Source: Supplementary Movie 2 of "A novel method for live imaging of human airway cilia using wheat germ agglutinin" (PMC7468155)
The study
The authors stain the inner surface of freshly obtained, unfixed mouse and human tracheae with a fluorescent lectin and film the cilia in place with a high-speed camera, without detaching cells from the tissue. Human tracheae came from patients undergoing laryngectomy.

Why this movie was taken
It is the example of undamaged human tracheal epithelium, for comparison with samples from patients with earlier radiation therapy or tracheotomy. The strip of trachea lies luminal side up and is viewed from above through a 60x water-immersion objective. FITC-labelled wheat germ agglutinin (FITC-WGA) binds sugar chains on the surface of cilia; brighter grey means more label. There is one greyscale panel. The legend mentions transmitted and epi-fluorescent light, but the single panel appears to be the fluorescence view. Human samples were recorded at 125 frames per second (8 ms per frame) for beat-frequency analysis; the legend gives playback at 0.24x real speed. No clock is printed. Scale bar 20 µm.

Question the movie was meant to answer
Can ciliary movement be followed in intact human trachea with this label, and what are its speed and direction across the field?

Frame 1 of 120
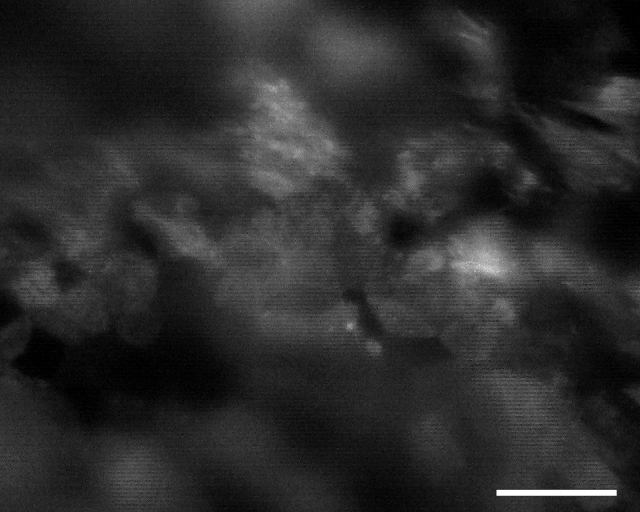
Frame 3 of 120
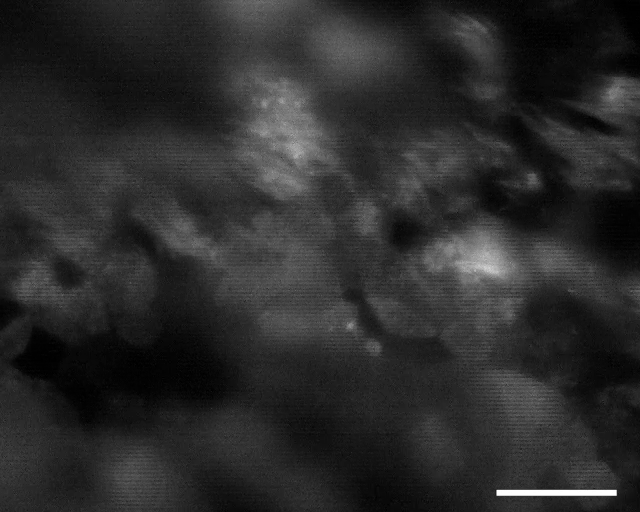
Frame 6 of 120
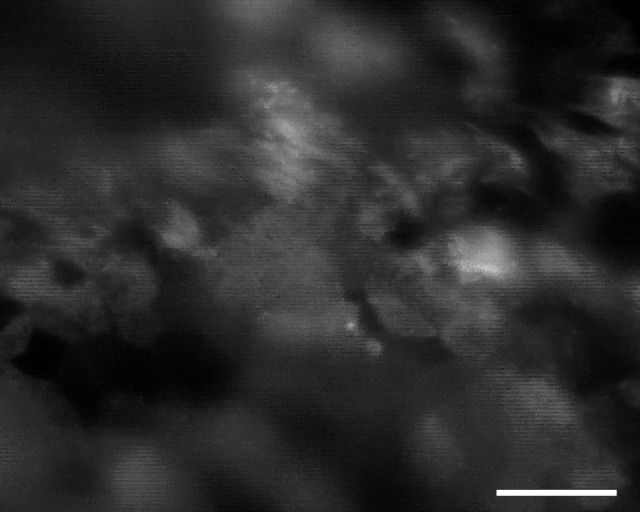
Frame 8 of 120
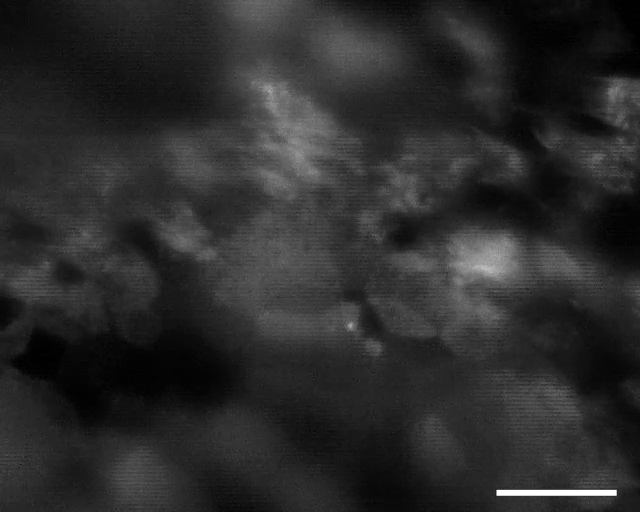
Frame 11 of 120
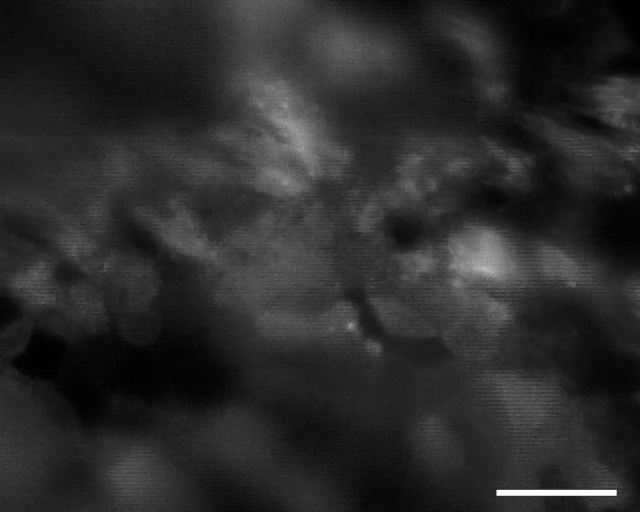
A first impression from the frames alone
The slow beat has an ordered sequence: faint outer extension, bright inner swelling, abrupt loss. In the kymograph, a faint extension roughly 1-2 µm beyond the tuft edge appears several frames before each collapse (clearest near frames 23-27, 44-46, 64-66, 84-86 and 105-107). The label then lies closer to the tuft, brightens for about four frames and vanishes within one or two. The order repeats in every full surge. This is more than the slow rise and fast fall in the notes: it suggests that cilia first come into view reaching away from the tuft, swing back over it, then leave the plane quickly. The last step could be the fast effective stroke, but a steep exit from focus would look the same.

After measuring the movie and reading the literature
One slow tuft shows the textbook airway-cilium stroke
In one slowly beating tuft of human windpipe cilia, the label creeps outward and to one side, then snaps back across the tuft in about 20 milliseconds in six of six beats, which fits the ordinary slow-recovery, fast-power-stroke beat of airway cilia seen from above.

No side view, focal stack or tracer exists for this tuft, so which step is the effective stroke is inferred, not seen.

The sequence itself holds in six of six surges. A faint extension appears at the top edge, label then builds up on the right shoulder of the tuft, and it falls quickly. Extension peaks are at frames 2, 27, 46, 66, 86 and 106, and swelling peaks at 9, 29, 49, 70, 90 and 110. Both share a 20-frame period, about 160 ms, with a four-frame lag. The rise takes 7-8 frames, the fall 2-3.

The reader proposed phase averaging as a refuting test. I ran it and the two zones stay together: one patch of extra label emerges at the top edge, slides down and right as it brightens, then crosses back to the upper left. A neighbour beating every 10 frames sits beside the extension, but the extension is absent at the neighbour's other beat in five of five scored cycles.

The last step needs correcting. Label peaks pass from right to middle to upper left in six of six cycles, and a scan of the movie finds that order, with the fall, only around the six collapses. Movement is therefore seen. But not all the label arrives: the three boxes together lose 17-21%, and the upper-left box mostly refills to its resting level, with an overshoot of 7-11 grey levels. Some label also leaves focus or is hidden.

The fast leg runs at 151-157 degrees, in the sector of the paper's rose diagram. A second tuft, with a 15-frame period, also drifts slowly and snaps back in eight of eight events, at 127-149 degrees in 19 of its 20 fastest steps, though I saw no clear rest or outer extension there. About half of the asymmetric tiles across the field, 128 of 259, share the general direction. I infer a slow recovery stroke, a fast effective stroke and, in the slow tuft, a rest between them.

This is known biology. Fast effective and slow recovery strokes were tracked in mouse tracheal cilia, and a rest after the effective stroke is stated for tracheal cilia. The paper gives directions and mean frequency only; I read the text and legends and opened all five figures.

Two leads are weak. The sideways recovery path touches an old dispute, but the field shows no common rotation sense. The one-beat-in-two relation to a neighbour drifts in phase. The other movies offered no comparable tuft, so repetition across samples is untested.

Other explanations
1. Steep exit from focus (reader's alternative). For: three-box sum falls 17-21%, face falls 1-6%. Against: a transient peak crosses the middle box in order in 6 of 6 cycles, which dimming in place would not give. 0.09 as main cause; as a contributor alongside the stroke, likely.
2. Outer extension is a separate group. For: a neighbour at x470, y205 peaks every 9.9 frames and is bright just before the extension; neighbouring cells could share a period. Against: extension absent at the neighbour's other beat in 5 of 5 scored cycles and continuous with the swelling in the phase average. A second group locked at exactly the same period is not excluded. 0.05.
3. Compression, drift or scan stripes. Against: refresh jumps are 30 frames apart and tufts keep different periods. 0.01.

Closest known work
Nearest: PMC6197291 (opened by passage): isolated mouse tracheal cilia with a fast effective and slow recovery stroke on separate tip paths. Same asymmetry; differs in being single demembranated cilia. What is left as new here is only an example in intact human trachea.
PMC12517402 (opened by passage): states tracheal cilia rest at the end of the effective stroke (citing Ueno 2012) and beat back and forth in a plane; own data are Tetrahymena.
PMC3555703 (opened by passage): notes the older view of a sideways recovery sweep and that human respiratory cilia were later seen to beat in one plane; own data are rat ependyma.
PMC7817014 (opened by passage): mouse tracheal cilia with effective and recovery strokes.
Sanderson and Sleigh 1981, rabbit trachea: not opened; recalled lead only.

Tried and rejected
Common rotation sense of the beat path: 47% of tiles clockwise in the main movie, within the shuffled range 46-54%. Locally, centroid loops clockwise in 5 of 6 cycles, small area; the odd one is the truncated first cycle. Not claimed.
Same tile test in other movies: movies 1 and 3 broad; movie 4 uniform across the field for a reason I did not identify; none tests the sequence.
2:1 locking to the neighbour: phase drifts by about 2 of 10 frames. Not claimed.
Full transfer of label to the upper left: not supported, part is lost.
Neighbour beating at 10 frames as the source of the extension: rejected.
Pure defocus as the main cause: disfavoured by the ordered middle-box peak.

